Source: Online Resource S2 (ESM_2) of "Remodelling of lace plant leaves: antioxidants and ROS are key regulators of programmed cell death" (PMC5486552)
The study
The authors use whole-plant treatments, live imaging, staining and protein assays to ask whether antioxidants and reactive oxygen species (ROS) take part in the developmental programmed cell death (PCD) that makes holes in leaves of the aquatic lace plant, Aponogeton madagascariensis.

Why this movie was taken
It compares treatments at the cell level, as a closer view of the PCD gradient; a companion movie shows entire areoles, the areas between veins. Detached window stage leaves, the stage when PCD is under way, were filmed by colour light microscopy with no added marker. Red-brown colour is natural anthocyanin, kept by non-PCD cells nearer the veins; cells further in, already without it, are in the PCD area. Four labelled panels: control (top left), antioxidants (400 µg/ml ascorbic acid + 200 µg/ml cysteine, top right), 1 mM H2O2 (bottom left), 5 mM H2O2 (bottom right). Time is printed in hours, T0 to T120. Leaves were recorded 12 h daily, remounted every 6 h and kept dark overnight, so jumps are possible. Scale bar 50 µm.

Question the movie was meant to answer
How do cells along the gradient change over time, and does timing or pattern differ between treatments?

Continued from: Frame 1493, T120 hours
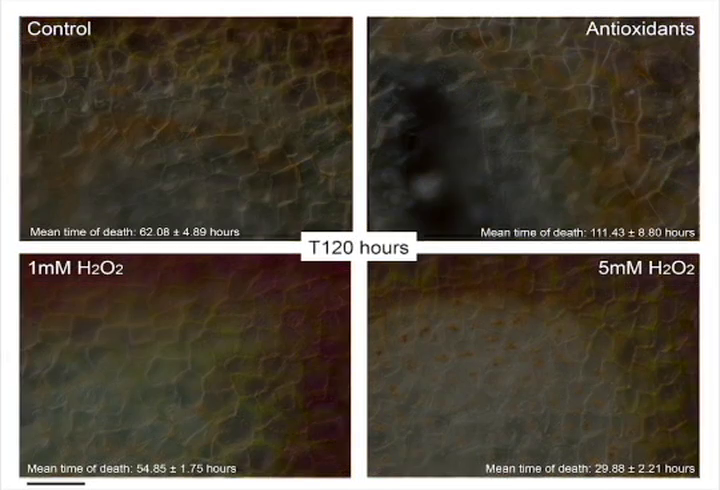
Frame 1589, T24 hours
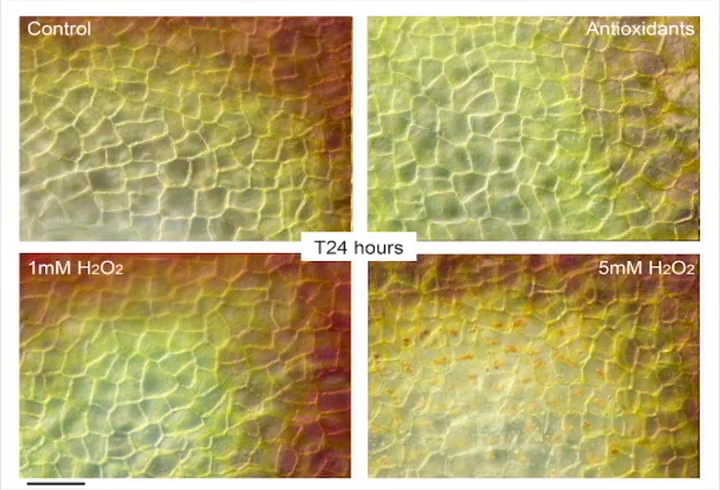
The leaves have not recovered; the replay runs again from T0 to T24, when PCD cells are losing pigment and, in this field, mostly not yet collapsing. Inner control cells have already turned pale by T12, whereas antioxidant-treated cells at the areole centre reach a comparable grey, see-through state only around T24, with walls still taut and closed. Scavengers may therefore delay chloroplast dismantling as well as the later collapse, although a younger starting stage or a different focal layer could give the same lag. In 1 mM H2O2, the centre also stays greener than the control, so this early step is not visibly hastened by mild peroxide. Only the 5 mM leaf clearly departs from the sequence, going from firm, paling cells at T12 to faint walls and clumped contents at T24, more like oxidative failure than faster PCD.

Near the veins, control cells that were pale at T0 become red-brown. Antioxidant-treated border cells look duller at T12, then gain only a slight brownish-purple tint by T24.

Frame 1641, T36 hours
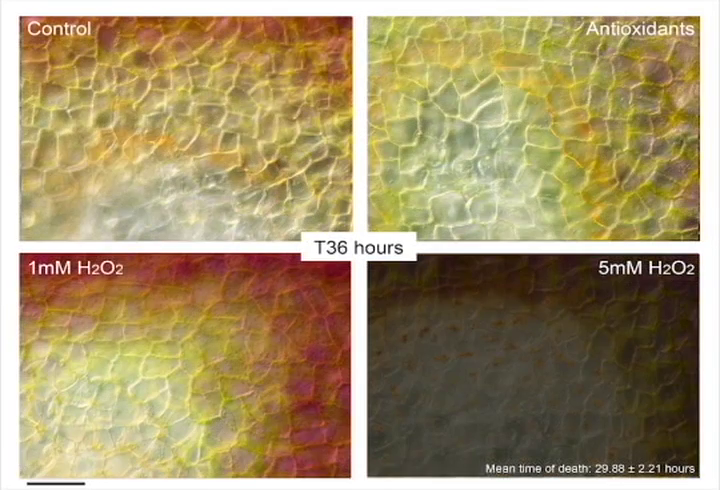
Peroxide-treated cells keep losing pigment without the buckling seen in the control. In the 5 mM leaf, bleaching reaches outward: rows still yellow-green at T24 are colourless by T36, on one side right up to the anthocyanin-bearing cells, where it stops rather sharply. There the border cells turn rusty, much as orange cells edge the clearing in the control and antioxidant leaves. On the other flank, several rows stay yellow-green with clear outlines. The clumps stay in place within the cleared tissue, so plastid pigment is probably being oxidised or leaking from dying cells, while the clumped residue resists. Anthocyanin cells may be better buffered against ROS; the PCD cells here are already reported dead and the panel is dimmed.

In 1 mM H2O2, inner cells yellow and their walls lose contrast, and small brownish specks appear along some of them. These might be a milder version of the 5 mM clumps, or the organelle aggregates that normally form in PCD cells.

Control cells instead crumple at the areole centre, whereas many cleared antioxidant-treated cells keep firm walls, again consistent with delayed collapse. All these changes fall within one jump.

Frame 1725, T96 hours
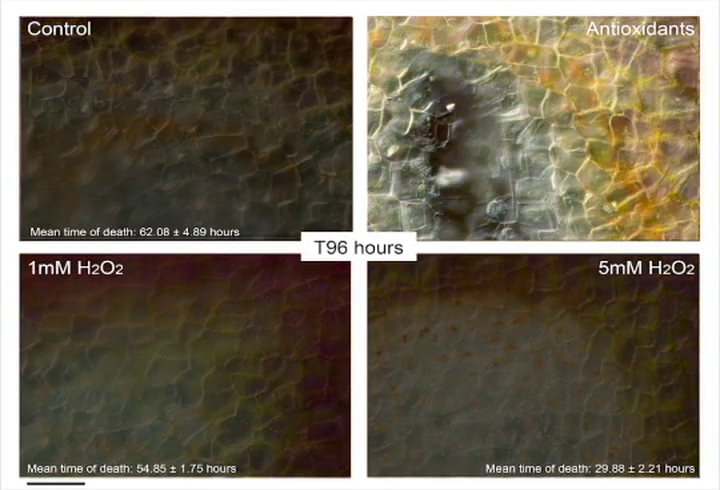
Border cells, still pigmented at T36, change at different rates. In 1 mM H2O2, a few cell rows between the clear centre and the veins fade from red to pale orange by T48, while cells nearest the veins stay magenta. Anthocyanin loss therefore probably continues outward, although refocusing could contribute. The brownish specks do not obviously enlarge into clumps, which weakens my suggestion that they are a milder 5 mM response. Control cells clear and buckle beyond their orange-tinted neighbours over the same 12 h.

In the antioxidant-treated leaf, the centre crumples by T48, sinks by T72 and is a dark, debris-filled trough by T96. The orange tint hugs the clear patch at T48, but by T96 lies farther out, with pale, outlined cells between. Cell-by-cell matching in the companion view places the tint in largely the same cells, carried outward as the areole widens, so it looks more like a lasting state of particular border cells than a signal passed from cell to cell; a slight outward broadening on one side is possible. The pale cells between have lost their remaining green where they stood. The dimmed panels show no clear further change after T48.

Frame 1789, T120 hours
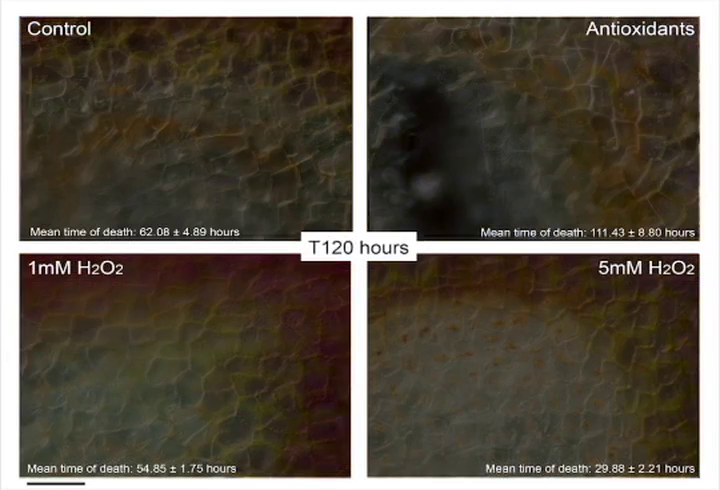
The antioxidant-treated leaf's PCD cells pass to reported death in a single unrecorded step after a static T96 view, so the order of their final failures is unknown. What can be seen is graded: the trough at the areole centre keeps a dark box and one blurred bright remnant, the cleared cells beside it look blurred, and border walls nearer the vein remain traceable with their orange tint persisting beneath the editorial dimming. The companion view at this time shows the cells flanking the trough still clearly outlined, so the blur comes from a collapsed centre lying out of focus more than from wall dissolution, and no open hole is established. Wall loss therefore seems slow here compared with ordinary lace plant PCD, in which walls nearly vanish within 24 h of plasma membrane collapse (PMC3466136).

The mean of 111.43 h, about 1.8 times the control, still supports delayed death with scavengers. The other three panels do not change.

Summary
Lace plant leaves make holes by programmed cell death that spreads from each areole centre toward the veins, so neighbouring cells hold successive stages. At T0 all four leaves had anthocyanin-bearing cells near the veins and intact, chlorophyll-coloured cells further in. Control inner cells paled by T12, lost almost all chlorophyll and were crumpled by T36 (hazy and buckled at the very centre by T24 in the companion whole-areole view), and buckled further outward by T48, probably through turgor loss after tonoplast rupture. Antioxidant-treated cells were still taut at T24, first disordered at T36, crumpled at the centre by T48, sank by T72 and formed a dark, debris-filled trough by T96, inside a border that took in few new cells. In 5 mM H2O2, inner cells kept crisp walls at T12 but had faint walls and pigmented clumps by T24. In 1 mM H2O2, cells cleared by T48 without widespread buckling. Reported mean death times, probably for the PCD cells, are 29.88 h (5 mM), 54.85 h (1 mM), 62.08 h (control) and 111.43 h (antioxidants). The movie replays the same held views, so returns after T120 are not recovery, and no open hole was confirmed.

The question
Partly. Along the gradient, cells lose chlorophyll before they crumple, and clearing spreads outward (control, T12 to T48). Timing differs: 5 mM fails by T24, while antioxidant-treated cells lag control by roughly 12 h in early greenness loss, form a smaller clear patch (about 105 against 230 µm at T36) and are not reported dead at T96. The 1 mM leaf also pales later than control, yet its mean death is slightly earlier, so mild peroxide does not visibly hasten the early steps. Pattern differs too: control and antioxidant centres buckle (by T48), whereas peroxide-treated cells bleach, with clumps at 5 mM. These results fit ROS promoting death, but single leaves, possibly different starting stages, unrecorded nights and dimmed panels prevent attributing every difference to developmental PCD.

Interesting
1. Orange-tinted cells edge the clearing zone in control (from T36) and form a complete ring with antioxidants (T36 to T120); a rusty band borders part of the cleared 5 mM field at T36, with no clear band in 1 mM. The antioxidant ring stays in largely the same cells, moving out as the areole widens. They may expose carotenoids or hold oxidised phenolics. The tint is clear, its cause uncertain. Microspectrophotometry, pigment extraction and viability dyes on tracked cells could test this.

2. In 5 mM, clumps about 6 µm across form between T12 and T24, densest toward the anthocyanin border, and stay in place without obvious buckling. They may be the organelle aggregates of ordinary PCD (PMC3466136), discoloured, or products of oxidative death before ordered dismantling. Confidence is moderate for a distinct overall pattern, low for mechanism. Tonoplast and plastid imaging, Evans blue, and catalase or protease-inhibitor treatment could separate these.

3. Between T48 and T96, antioxidant border cells on opposite sides of the PCD zone move about 20% apart while the veins move about 13% apart. The areole may be widening and pulling on a weakened centre, which could help open the hole. Confidence is moderate for the movement, low for the cause, since remounting can flatten a leaf. Tracking untouched leaves with through-focus imaging and cutting the border to test tension would distinguish these.

